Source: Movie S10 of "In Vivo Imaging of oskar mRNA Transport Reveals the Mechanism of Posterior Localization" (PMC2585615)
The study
The authors film fluorescently labelled particles containing oskar mRNA in living Drosophila oocytes, in wild-type and in mutants with defective oskar localization, and track individual particles to learn how the mRNA is moved.

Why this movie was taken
It is one of a set on localization mutants. The female is mago1/Df(2R)F36, mutant for Mago nashi, an exon junction complex component. GFP-Stau, a GFP fusion of the RNA-binding protein Staufen, marks oskar particles as small bright spots; the larger grey round structures are yolk vesicles, also visible in wide-field imaging. Images are single-plane, wide-field and deconvolved. The posterior pole is to the right. The movie opens on a wide view labelled "mago" (scale bar 20 µm); by the end it shows what appears to be a magnified region, with coloured lines that appear to mark the tracks of individual particles. The frame interval is not stated for this movie; the paper generally imaged GFP-Stau at 2–4 frames per second.

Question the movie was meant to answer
Are GFP-Stau particles present in the mago mutant oocyte, where are they, and how do they move, if at all?

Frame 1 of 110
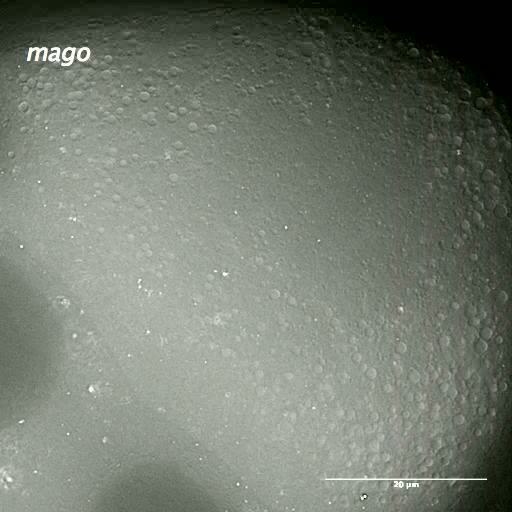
This is a Drosophila oocyte, whose posterior pole must accumulate oskar mRNA because Oskar protein assembles the germ plasm there and specifies the abdomen. Nurse cells transcribe and splice oskar and pass it into the oocyte, where kinesin-1 normally carries it along microtubules to the posterior cortex. Staufen binds the mRNA, so GFP-Stau spots report the particles. Splicing loads oskar with the exon junction complex, which includes Mago nashi. In mago mutants oskar is known to fail to reach the posterior; the question is whether particles still form and engage motors, or are never properly assembled or moved.

Here, particles are present: small GFP-Stau spots lie scattered through the yolk-bearing oocyte, with a few brighter groups toward its anterior side. An oblique border separates this cytoplasm from a neighbor without yolk, containing two large rounded areas that exclude GFP-Stau. These are almost certainly nurse-cell nuclei, so the largest clusters, beside them, lie in nurse cells rather than the oocyte. The posterior cytoplasm, packed with yolk vesicles near the cortex, holds few spots, and no GFP-Stau crescent lines its cortex in this plane. Loss of Mago therefore has not abolished particles but leaves them unlocalized. A single frame cannot show whether they are transported, diffusing or stationary.

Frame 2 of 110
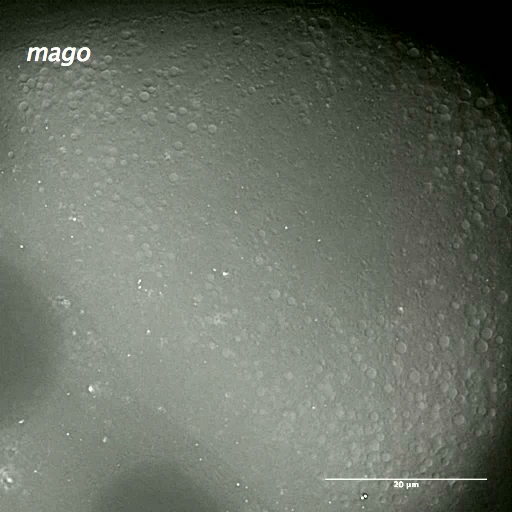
Most oskar particles stay where they were over this single interval. The GFP-Stau spots in the central cytoplasm, the brighter groups further anterior and the pair among the posterior yolk vesicles all hold their positions, and the vesicles around them barely shift. The cytoplasm is therefore not streaming strongly enough here to carry particles along. A few faint spots beside the anterior groups change in brightness or position, but particles drifting through the thin focal plane would look the same, so I would not call this transport.

This stillness does not yet show that loss of Mago disables the motors. In wild-type oocytes only a minority of oskar particles move at any moment, at roughly half a micron per second. If the frames are a fraction of a second apart, as is usual in this study, even a motor-driven particle would advance only a small fraction of a micron. Sustained, directed runs over many frames are needed to tell.

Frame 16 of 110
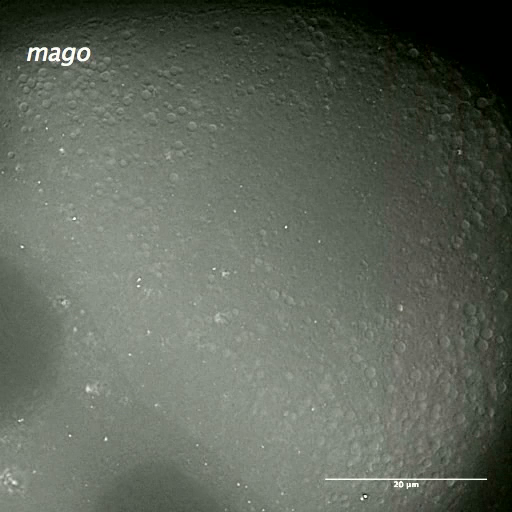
Motors are probably carrying at least two oskar particles without Mago, while most particles remain where they were. In the oocyte cytoplasm between the center and the posterior-side yolk, a faint GFP-Stau spot advances in small, steady steps through the whole interval, about 2.3 µm in all. At 0.25-0.5 s per frame that is roughly 0.3-0.65 µm/s, around the reported wild-type mean of 0.36-0.47 µm/s (PMC5643094). It slants toward the nurse-cell border, so it is not gaining on the posterior.

A second spot appears among the lateral yolk vesicles by about frame 6 and runs about 2 µm toward the lateral cortex at a similar pace, slipping past a vesicle that does not move, then dims as it probably leaves focus. The two headings differ and the vesicles hardly shift, so flow cannot explain both; motors on differently oriented microtubules can. The isolated central particles and the groups anterior to them hold position, probably tethered or hindered in crowded cytoplasm. The nurse-cell clusters blur or dim, which focal drift explains better than disassembly. No GFP-Stau has gathered at the posterior cortex.

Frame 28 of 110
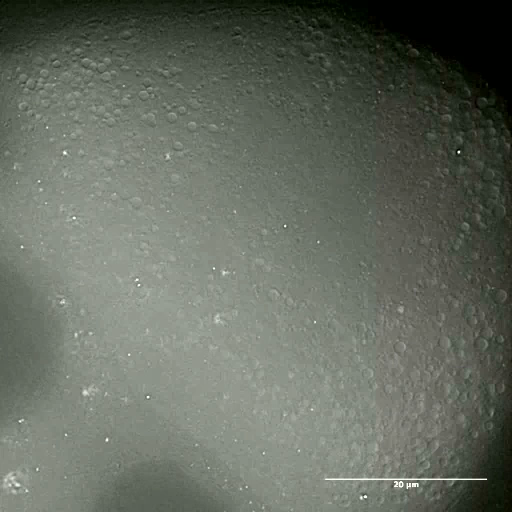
Oskar particles are stopping and starting individually, as motor-driven cargo does. The faint particle that ran toward the nurse-cell border covers about 1 µm more, then halts around frame 21 and stays put. The lateral particle reappears on its earlier course, reaches a point about 1.5 µm further on by frame 22, and also stops. A third, lying just inside the oocyte beside the nurse-cell border, creeps, then runs about 1 µm along the border between frames 22 and 27 while its GFP-Stau spot brightens, probably as it comes into focus. At 0.25-0.5 s per frame its run is about 0.4-0.8 µm/s.

The isolated central spots and the groups anterior to them stay within about half a micron. A particle moving at the usual wild-type speed would have covered micrometers, so these are probably paused, tethered or caged. That alone is not a mutant defect, since only about 12% of wild-type oskar particles are mobile (PMC5643094). One spot among the posterior yolk brightens in place, probably by entering focus. The posterior cortex still has no GFP-Stau crescent.

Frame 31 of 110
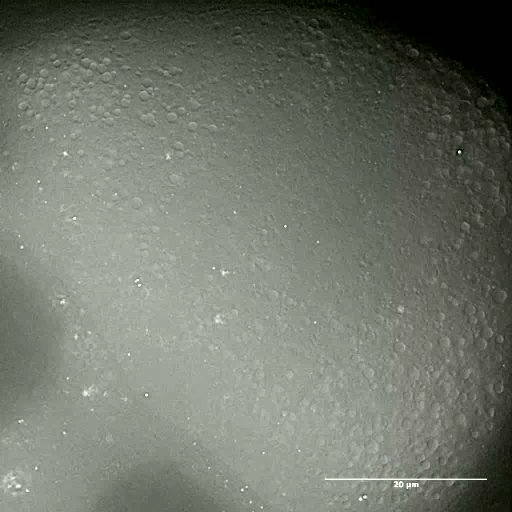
One oskar particle resumes a directed run over these three frame intervals, probably about a second. The bright GFP-Stau spot just inside the oocyte along the nurse-cell border pauses for a frame, then advances about 0.3 µm on its earlier heading, parallel to the border. The step is short, but it continues the same course, so a brief pause in motor-driven transport is the likely reading.

Across the border, several nurse-cell spots beside the nuclei shift by up to about 0.3 µm in roughly the same direction, which suggests a slow drift of nurse-cell cytoplasm rather than independent motor runs. The particle in the oocyte moves the opposite way, so that drift is not carrying it. The isolated spots in the central cytoplasm, the paired spots anterior to them and the bright particle among the posterior yolk stay essentially in place. The posterior cortex still shows no GFP-Stau crescent.

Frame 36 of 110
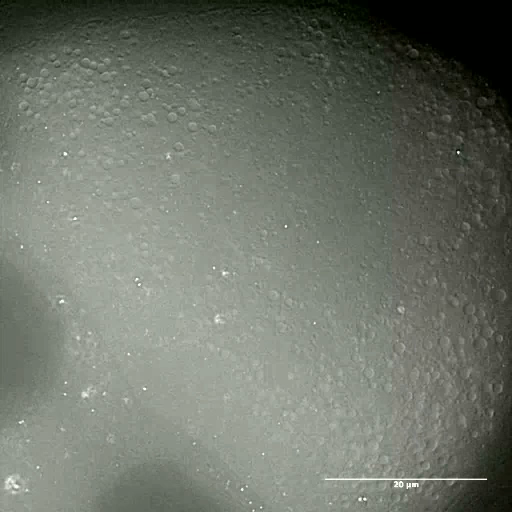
One oskar particle keeps running while most stay put, in the clear manner of motor-driven cargo. Just inside the oocyte, beside the nurse-cell border, the bright GFP-Stau spot advances through every frame, covering about 0.8 µm. At 0.25-0.5 s per frame that is roughly 0.3-0.6 µm/s, within the wild-type range. Its path turns gently, much as the border itself does, so the particle may be following microtubules that lie along the oocyte's anterior cortex. This course does not take it toward the posterior.

The nurse-cell spots and cluster on the other side of the border drift the opposite way, and oocyte spots several micrometers away hold still, so flow is an unlikely carrier. Loss of Mago therefore leaves at least some particles able to engage a motor. The central particles remain paused or tethered, the posterior one among the yolk barely shifts, and the posterior cortex still has no GFP-Stau crescent.

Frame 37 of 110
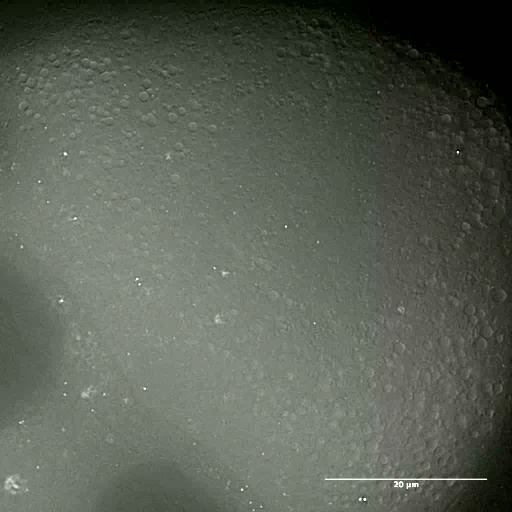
The oskar particles stay put over this single interval. The GFP-Stau spots in the central cytoplasm, the bright one among the posterior yolk vesicles and a fainter one near the lateral yolk all keep their positions, and the neighboring vesicles barely shift. The oocyte cytoplasm is therefore not flowing appreciably, and these particles are probably paused or tethered. At 0.25-0.5 s per frame, however, a particle moving at the wild-type speed would advance only 0.1-0.25 µm, so one step says little about motor activity.

The runner beside the nurse-cell border makes no clear further advance, moving less than 0.05 µm. Having covered about 0.15 µm per frame until now, it has probably paused, as motor-driven particles often do. The nurse-cell clusters look fainter, but the whole field dims with them, so this is no evidence of disassembly. The posterior cortex still lacks a GFP-Stau crescent.

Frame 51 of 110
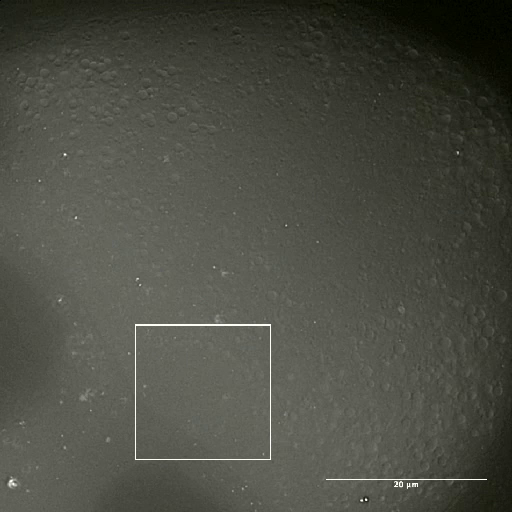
Most oskar particles remain parked, and the last runner now slows to a stop. The particle beside the nurse-cell border creeps only about 0.3 µm further over five frames, then holds, so its motor has probably stalled or let go. The isolated GFP-Stau spots in the central cytoplasm, the pair anterior to them and the bright particle in the posterior yolk stay within about 0.2 µm. Only the first eight or nine frame intervals carry motion, because the image freezes when the authors' box appears; this is about 2-4.5 s at the usual rate, still enough for a wild-type-speed particle to cover about a micrometer or more. The parked particles are thus paused, tethered or caged.

In the nurse cell, separate spots near one nucleus drift up to about 1 µm in parallel before the freeze, which fits slow bulk movement of that cytoplasm. A large nurse-cell cluster becomes more compact, perhaps through a focus change. The field dims abruptly as the box appears, so I would not read particle loss or bleaching into faded spots. The box, about 17 µm wide, frames mainly oocyte cytoplasm by the border, including the stopped runner. The posterior cortex still has no GFP-Stau crescent.

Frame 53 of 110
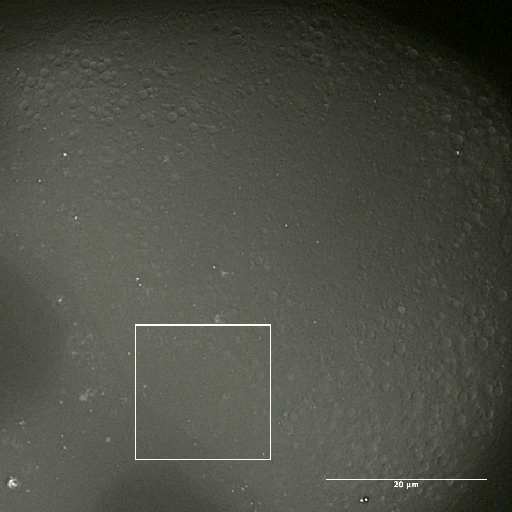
Neither the oskar particles nor the cytoplasm around them moves over these two intervals, because the authors are holding one image while they mark the region to be magnified. Even the faintest GFP-Stau spots and the yolk vesicles keep exactly their places. This stillness therefore says nothing about whether particles are tethered or motors are idle in the mago mutant.

The distribution is unchanged: particles remain scattered through the oocyte, the largest clusters lie in the nurse cells, and no GFP-Stau crescent lines the posterior cortex.

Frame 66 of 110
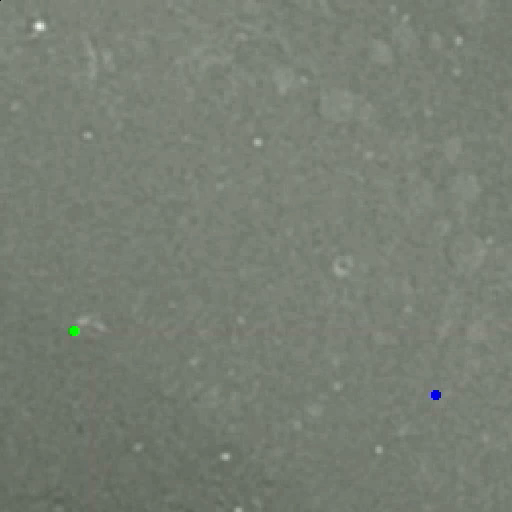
No new oskar particle motion can be read from this interval: the held image persists, and the authors then enlarge the boxed cytoplasm and return to the start of the same recording. The enlarged view matches the boxed region in the movie's opening frame, spot for spot. What follows can therefore show known moments more closely, but adds no later time.

The enlarged region is mostly oocyte cytoplasm; a corner of darker nurse cell lies across the border. About a dozen small, separate GFP-Stau spots sit among a few faint yolk vesicles, so particles exist in the oocyte as discrete units and loss of Mago does not force them all into aggregates. The bright spot in the held image that now seems missing from the anterior edge is the border runner, back at its starting place with a duller, smeared signal. The authors mark two positions about 12 µm apart: this runner, and the faint particle seen earlier heading toward the nurse-cell border.

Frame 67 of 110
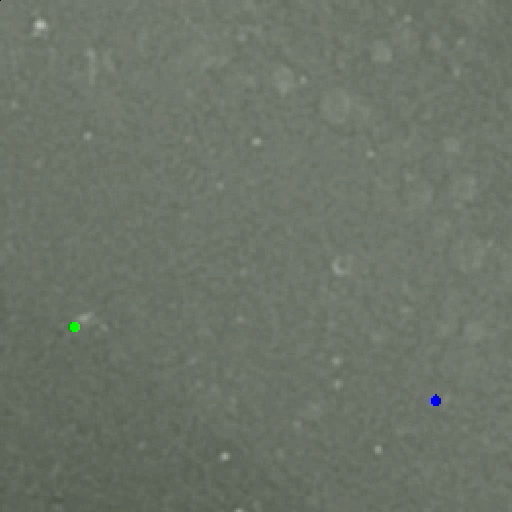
Two oskar particles probably begin to move while their neighbors stay put, in an enlarged replay of the movie's first two frames. The authors' markers, set just beside the particles, advance about 0.15 and 0.2 µm in roughly opposite directions: the runner inside the nurse-cell border heads one way along it, while the particle deeper in the oocyte heads the other way and slants toward the border. At 0.25-0.5 s per frame this would be roughly 0.3-0.8 µm/s, around the wild-type speed. The nearby unmarked GFP-Stau spots and the ring-shaped vesicle hold to within about 0.05 µm, so a shared cytoplasmic flow would not explain both shifts. Still, one step is close to tracking error, and the particles themselves shift only about 0.1 µm.

Several other spots change brightness in place: one of a close pair becomes clearer, while a few elsewhere fade. Small movements through the thin focal plane explain this better than particle assembly or loss.

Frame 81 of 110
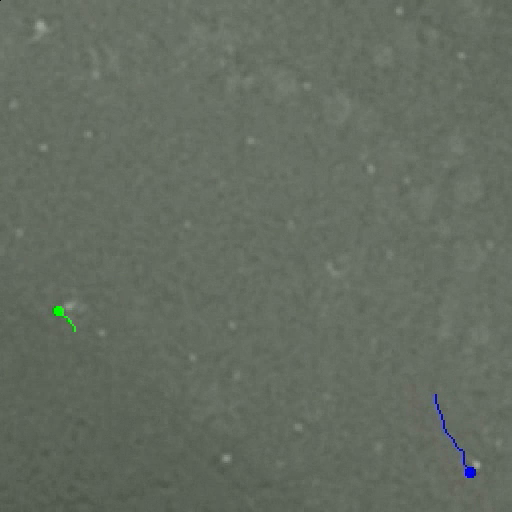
Motors are carrying an oskar particle without Mago, so the mutation does not abolish transport. The enlarged replay shows the faint run of the opening frames more clearly: one GFP-Stau spot advances about 2.5 µm over 14 frames at nearly constant pace, roughly 0.35-0.75 µm/s at the usual frame rates, which is within the wild-type range. Its slightly bent path, far longer than the shifts of nearby vesicles and parked spots (mostly under 0.25 µm, at most about 0.5 µm), fits a motor following microtubules better than diffusion or flow.

Measured against the oblique anterior border of the oocyte, it runs partly along the border and closes on it by almost 1 µm, so it is not heading posteriorly. The second, elongated particle moves the other way along the border, about 0.7 µm, mostly in the first half, then stalls; over this stretch it is the weaker case for transport. Opposite headings fit a weakly polarized microtubule network. The defect may lie in directional bias or run frequency, which two selected tracks cannot measure. Other spots fade or brighten in place, probably through focus.

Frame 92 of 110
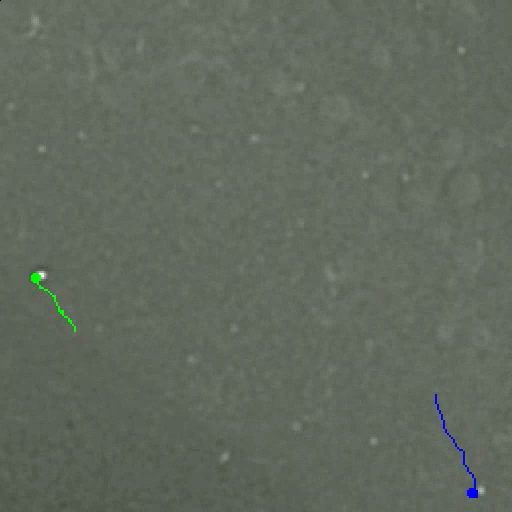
Loss of Mago does not prevent motor-driven transport, and the second oskar particle now supports that too. After its stall it creeps, then runs, covering about 1.4 µm along the inner side of the nurse-cell border. In the last four frames it reaches roughly 0.2 µm per frame, or 0.4-0.8 µm/s at the usual rates, so the stall now looks like a pause between runs. Its GFP-Stau signal sharpens from a smear to a bright, compact spot, probably as the particle enters focus.

The first particle does the reverse: it runs another 0.7-1 µm, slanting toward the border, then stops about halfway through. Pausing at different times and moving in opposite directions argue against shared flow, as do unmarked spots that mostly stay within 0.3 µm. Such headings could reflect kinesin on mixed-polarity microtubules or, for either run, a minus-end motor. Neither particle makes net progress toward the posterior that could localize it.

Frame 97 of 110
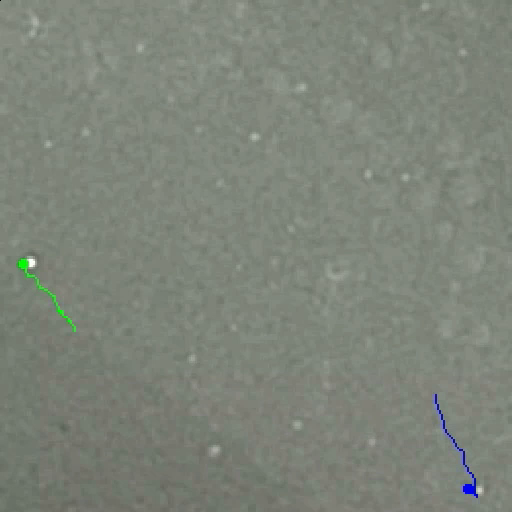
The second oskar particle keeps travelling along the inner side of the nurse-cell border while the first stays paused, so the motor-driven run seen in the previous interval continues. The particle advances another 0.6 µm or so over five frames in uneven steps, hardly moving in the first two. Its mean of about 0.12 µm per frame, or 0.25-0.5 µm/s at the usual rates, is slower than just before, perhaps because a motor briefly stalls or meets obstacles. Brightness swings across the whole field here, so the spot's own brightness says little.

The first particle shifts by less than 0.2 µm. Most unmarked spots hold, but one several micrometers from the runner drifts about 0.4 µm on a similar heading. Slow transport or local flow could explain that; a stationary spot lying between them and another near the anterior edge drifting the opposite way argue against one shared stream. Neither tracked particle gains appreciably on the posterior here, but two chosen tracks cannot establish overall directional bias.

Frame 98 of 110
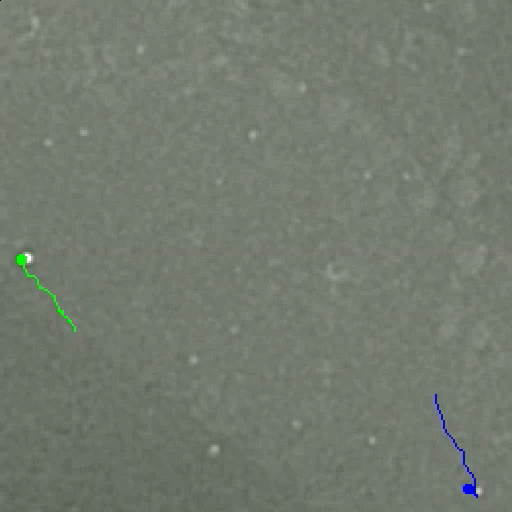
The second oskar particle keeps moving, and its motor appears to be back near full pace after the slower stretch just before. The GFP-Stau spot and its marker shift together by about 0.16 µm along the nurse-cell border, which is roughly 0.3-0.65 µm/s at the usual rates. Since tracking began it has ended up almost 3 µm from its start, in an almost constant direction, which caged diffusion would be unlikely to produce. The heading follows the anterior side of the oocyte instead of leading to the posterior, and the movie cannot tell a kinesin on a misoriented microtubule from a minus-end motor.

The first particle remains paused, moving less than 0.05 µm. Most unmarked spots are equally still; one shifts about 0.1 µm on a heading similar to the runner's, too little over a single step to show transport or flow. A few spots fade or sharpen in place, probably through focus.

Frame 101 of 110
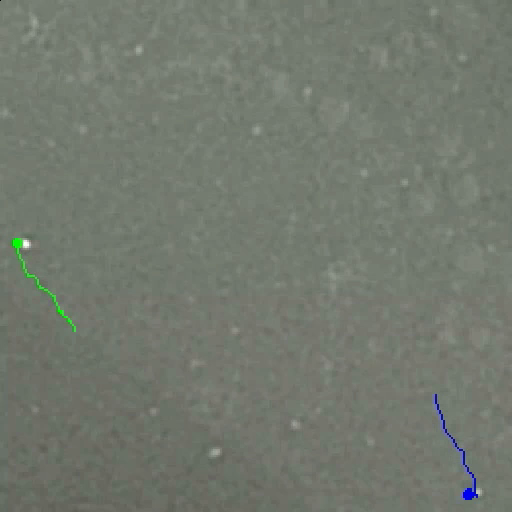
The second oskar particle is still being carried at a normal pace, further evidence that it engages a working motor without Mago. Its GFP-Stau spot advances through each of the three frames, about 0.5 µm in total. At the usual frame rates that is roughly 0.3-0.65 µm/s, and the particle is now more than 3 µm from where tracking began. Its path has bent, and the nurse-cell border beside it turns in much the same way, so the particle may be following a microtubule that curves along the oocyte's anterior cortex, where microtubules are known to be nucleated (PMC5643094). A switch to a crossing microtubule is also possible.

The first particle remains paused, its spot moving less than 0.1 µm. Unmarked spots shift by at most about 0.25 µm, in differing directions, so a shared stream does not explain the run. Two faint spots on the anterior side appear and a brighter one nearby fades, probably through focus. Neither tracked particle advances appreciably toward the posterior.

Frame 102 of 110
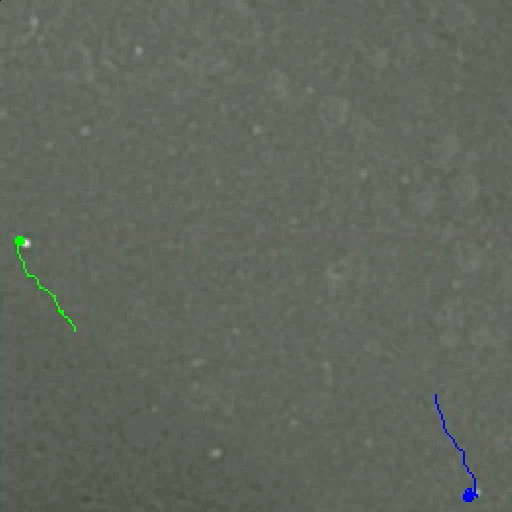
The second oskar particle all but stops in this step, having advanced in each of the three frames before. Its GFP-Stau spot shifts by only about 0.04 µm, against roughly 0.17 µm per frame just before, and the marker's slightly larger shift, under 0.1 µm, is close to tracking error. The motor may have paused, reached a microtubule end or crossing, or met an obstacle. One slow step cannot separate these from the uneven stepping seen earlier, and the particle has stalled and restarted before, so this need not be the end of its run.

The first particle stays paused, and most unmarked spots hold within about 0.1 µm, so the cytoplasm is not flowing appreciably. Several spots fade in place, but the whole field dims too, so neither bleaching nor particle loss can be inferred. Neither tracked particle makes meaningful progress toward the posterior.

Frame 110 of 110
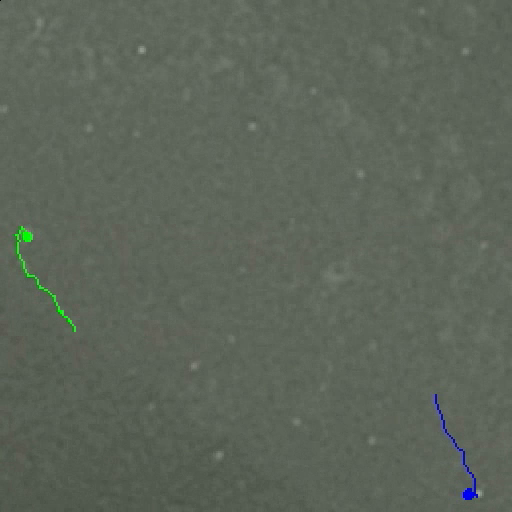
The second oskar particle has ended its fast run: it creeps onward, then stops. Its GFP-Stau spot moves only about 0.35 µm over the first five frames, well under half its earlier pace. The marker then appears to turn back, but the same moments seen earlier without markers show the spot holding within about 0.15 µm, so the particle pauses and does not clearly reverse. Detachment, a microtubule end or an obstacle could explain the stop; a few nearby spots shift 0.1-0.25 µm on headings similar to the creep, so slight local drift may contribute. The spot dims at the end, probably through focus. The first particle stays paused.

Across the movie, GFP-Stau particles form without Mago and lie scattered, with no posterior accumulation. At least three make directed runs of about 3.5 µm in the oocyte: the two tracked ones, one along the nurse-cell border and one closing on it, and one toward the lateral cortex in the opening frames. The paper reports that mago mutants reverse the slight posterior bias of wild-type transport. These tracks show that motility persists, but so few particles cannot demonstrate that reversal.

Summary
In wild-type oocytes, kinesin moves oskar particles along a weakly polarized microtubule network, and a slight posterior bias is known to localize the mRNA. Mago belongs to the exon junction complex that oskar acquires at splicing. Times assume 2–4 frames per second.

In this mago oocyte, GFP-Stau particles are scattered from the start. The brightest clusters lie across the oblique anterior border, in nurse cells beside their nuclei, and no posterior crescent appears in this plane. Only frames 1–45 (11–22 s) carry new time: frames 46–65 hold one image, and the magnified clip (frames 66–110) replays frames 1–45 with two particles marked.

One marked particle runs about 3.5 µm, slanting toward the nurse-cell border, and stops at frame 21 (replayed at 86). The other sits just inside that border, creeps, pauses, then runs along it from frame 22 (replayed at 87), ending about 3.5 µm from its start by frame 42. A third, unmarked, goes about 3.5 µm toward the lateral cortex in frames 6–22. Oocyte neighbors mostly move far less, so motors, not streaming, probably carry all three. Nurse-cell spots drift slowly together.

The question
The movie answers partly. Particles are clearly present without Mago, scattered through the oocyte and grouped on its anterior side, with no posterior cortical crescent. The companion wild-type Movie S1 shows a crowd of GFP-Stau spots along the posterior cortex from its first frame, so the absence here fits a localization failure, though this is one oocyte and one plane. Some particles clearly move: sustained runs reach about 0.4–0.8 µm/s at the usual rates, near the wild-type mean of 0.36–0.47 µm/s (PMC5643094), and alternate with pauses. Most others stay nearly still, but only about 12% are mobile in wild type too (PMC5643094).

Headings differ: one run closes on the anterior border by about 1.4 µm, one follows the border, one goes to the lateral side. Three tracks cannot show the reversed directional bias the paper reports, nor whether runs are rarer or slower.

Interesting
First, one particle hugs the nurse-cell border, within about 1.5 µm, and its path bends where the border turns (frames 1–42, replayed 66–107). It may ride microtubules lying along the anterior cortex. The path is clear; the cause is a guess. Imaging labeled microtubules with GFP-Stau would test it.

Second, particles run in differing directions and stop at different times (frames 2–42) while oocyte cytoplasm is nearly still. Mixed-polarity microtubules or opposing motors could explain this. I am confident of the headings. EB1 comets alongside GFP-Stau, with and without kinesin, would separate these.

Third, nurse-cell spots drift together, some by 2–3 µm over frames 1–45, opposite to the runner just across the border. Slow flow of nurse-cell cytoplasm is likely, but shared transport along parallel microtubules is possible; confidence is moderate. Tracking inert beads or vesicles there, and colchicine treatment, would help.

